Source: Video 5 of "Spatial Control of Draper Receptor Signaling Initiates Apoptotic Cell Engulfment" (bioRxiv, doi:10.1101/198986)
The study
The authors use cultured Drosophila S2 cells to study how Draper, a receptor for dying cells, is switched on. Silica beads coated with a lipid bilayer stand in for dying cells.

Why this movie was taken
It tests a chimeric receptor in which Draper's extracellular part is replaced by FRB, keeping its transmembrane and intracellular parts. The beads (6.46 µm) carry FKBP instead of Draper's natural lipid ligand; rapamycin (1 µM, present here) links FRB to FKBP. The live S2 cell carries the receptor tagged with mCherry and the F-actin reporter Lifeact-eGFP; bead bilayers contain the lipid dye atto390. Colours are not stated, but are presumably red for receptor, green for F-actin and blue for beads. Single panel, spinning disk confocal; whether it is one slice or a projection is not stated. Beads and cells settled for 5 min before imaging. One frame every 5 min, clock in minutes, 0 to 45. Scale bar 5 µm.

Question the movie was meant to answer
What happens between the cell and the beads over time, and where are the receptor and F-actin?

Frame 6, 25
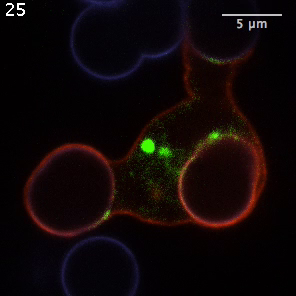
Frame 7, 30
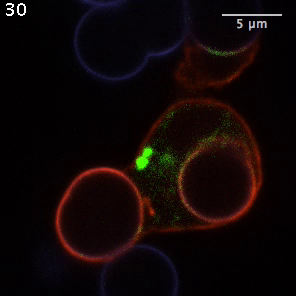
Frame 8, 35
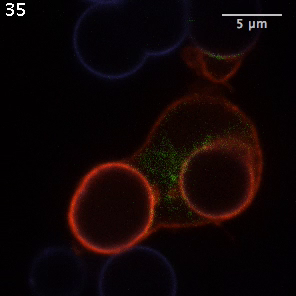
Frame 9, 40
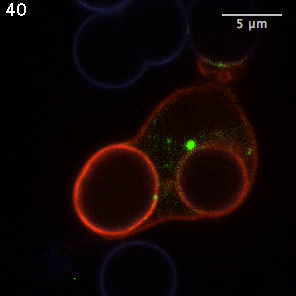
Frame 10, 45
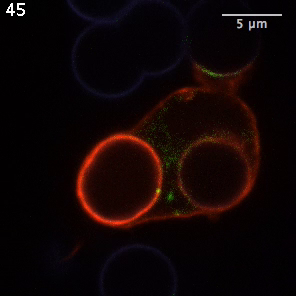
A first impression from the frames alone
The chimeric receptor keeps accumulating on the second target long after its outline is surrounded. Seen: receptor surrounds this target by clock 25, then the coat brightens through clock 45 (about 2.6-fold in the earlier notes) while free plasma membrane changes little. The cytoplasmic side also brightens, where no plasma membrane overlies the wrap. Established: FRB binds FKBP in rapamycin and bound receptor is retained. Inference: FKBP still has free sites after geometric wrapping, and receptor keeps arriving by diffusion through an open neck or by vesicle delivery. Coverage and receptor loading would then be separate steps, with loading slower. A focus change, or the wrap becoming more vertical in the slice, could contribute.

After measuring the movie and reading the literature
Receptor keeps loading onto one wrapped bead target
In one cell, the engineered eating receptor around one of two bead targets became about two and a half times brighter in the 20 minutes after membrane surrounded it in the imaged plane, while the free cell surface barely changed; the other target did not clearly do this.

First, what is missing. The claim that loading continues after wrapping needs 3D coverage, receptor per unit area, and a test of supply. One slice every 5 min gives none of these, and the paper has no such control movie. The effect is on 1 of 2 wrapped targets in one cell.

A phagocyte pulls membrane around a target as receptors at the edge bind ligand. A simple zipper expects each patch to be loaded when covered. Here, after removing bead colour that bleeds into the red display, receptor round the second target rises 324, 482, 658, 726, 830 from clock 25 to 45, 2.6-fold. Free membrane rises 1.15-fold. Saturation is negligible. The bead's own dye, an internal focus control, does not brighten; receptor per bead dye still rises about 1.8-fold in the most cautious version, not monotonically. The wrap begins close to free-membrane density (51 against 40) and ends at 133 against 49.

Several results go against a broad reading. The first target's coat is flat then falls, and per bead dye it is 144 to 145 uncorrected, or 172 to 214 with crosstalk corrected. The cytoplasm-facing arc of the second target, the cleanest single membrane, dips before clock 25, rises until 35, then stops; later gain is on outer and side arcs, where the cell's outer membrane may also lie. The target is too large and waisted for one bead, probably a tilted fused pair, so coverage above and below may have been unfinished. In-slice losses cover only about a fifth of the gain, so the source is unseen.

One other movie has a wrapped target. In Video 1, Draper-coloured signal on it about doubles from 6 to 18 min with steady cortex, but this is a projection with growing vesicle signal. Planar clusters in Videos 4 and 6 brighten and in Video 2 dim; none tests wrapping.

The likeliest cause, untested, is diffusion and capture: membrane covers first, then mobile receptor fills remaining ligand. Unfinished 3D wrapping is the main rival.

The paper says the chimera concentrates at the bead but I found no loading curve. The nearest paper opened, a receptor-diffusion model, treats the covered zone as already at ligand density. What is left as new is a single target that departs from this: a modest observation and a plausible new case of receptor trapping.

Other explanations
1. Wrapping not finished in 3D (about 25% as main cause). For: target looks like a tilted fused pair, one slice only, outer arcs rise longest, total in-slice red rises. Against: the in-slice ring at clock 25 is already thin and continuous, and 2.6-fold is large for this alone.
2. Outer plasma membrane folding onto the wrap, two membranes blurred into one (about 10%; likely contributor after clock 35). For: after 35 only outer/side arcs rise. Against: the cytoplasmic arc rises before 35; width nearly unchanged.
3. Focus or tilt only (about 8%). For: right target changes size, and uncorrected left dye falls less than bare beads. Against: red per dye still rises at least 1.8-fold.
4. Vesicle delivery (about 7%). For: total in-slice receptor rises. Against: no receptor-bright vesicles seen docking, but 5 min sampling would miss them. Not excluded.
5. Transfer from the first target. It loses 91k of in-slice red, about 40% of the left gain, but its bead dye falls too, so turning out of plane is enough to explain it. Not shown.

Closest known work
Nearest: PMC13061334 (passages read), a receptor-diffusion model of cup growth. Same: receptors diffuse in from free membrane and are held irreversibly by ligand. Differs: its growth equation takes the covered zone to be at ligand density and ends at full engulfment, so coverage and loading are one step. What is left as new: one target on which the wrap brightens after in-plane coverage. PMC4789268 (passages read): Fc receptor-ligand clusters on planar bilayers; each cluster's IgG rises and levels off, then clusters gather centrally. Same: continued build-up on bilayer ligand. Differs: planar, no wrapped target. PMC5897098 (passages read): an actin cuff blocks transmembrane and inner-leaflet diffusion into an open phagosome; it would argue against open-neck supply if such a barrier existed here. PMC6008046 (passages read): related chimeric receptors and bilayer beads; no loading curve in passages read. PMC2991294 (zipper model): search listing only, not opened.

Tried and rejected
Display bleed of bead colour into red: real (0.46) and removed; the rise persists. Saturation: negligible. General display brightening: rejected, free membrane 1.15-fold and bare beads fall. Pure focus change: disfavoured by dye on the same bead, not fully excluded. Transfer from first target: not shown. In-slice mass balance does not close, so it cannot identify the source. Dye-normalised factors above 1.8 depend on assumed crosstalk and are not relied on. Planar Videos 4 and 6 were first counted as repeats; withdrawn, because they have no wrapping step. The last literature search was refused because the limit was reached.

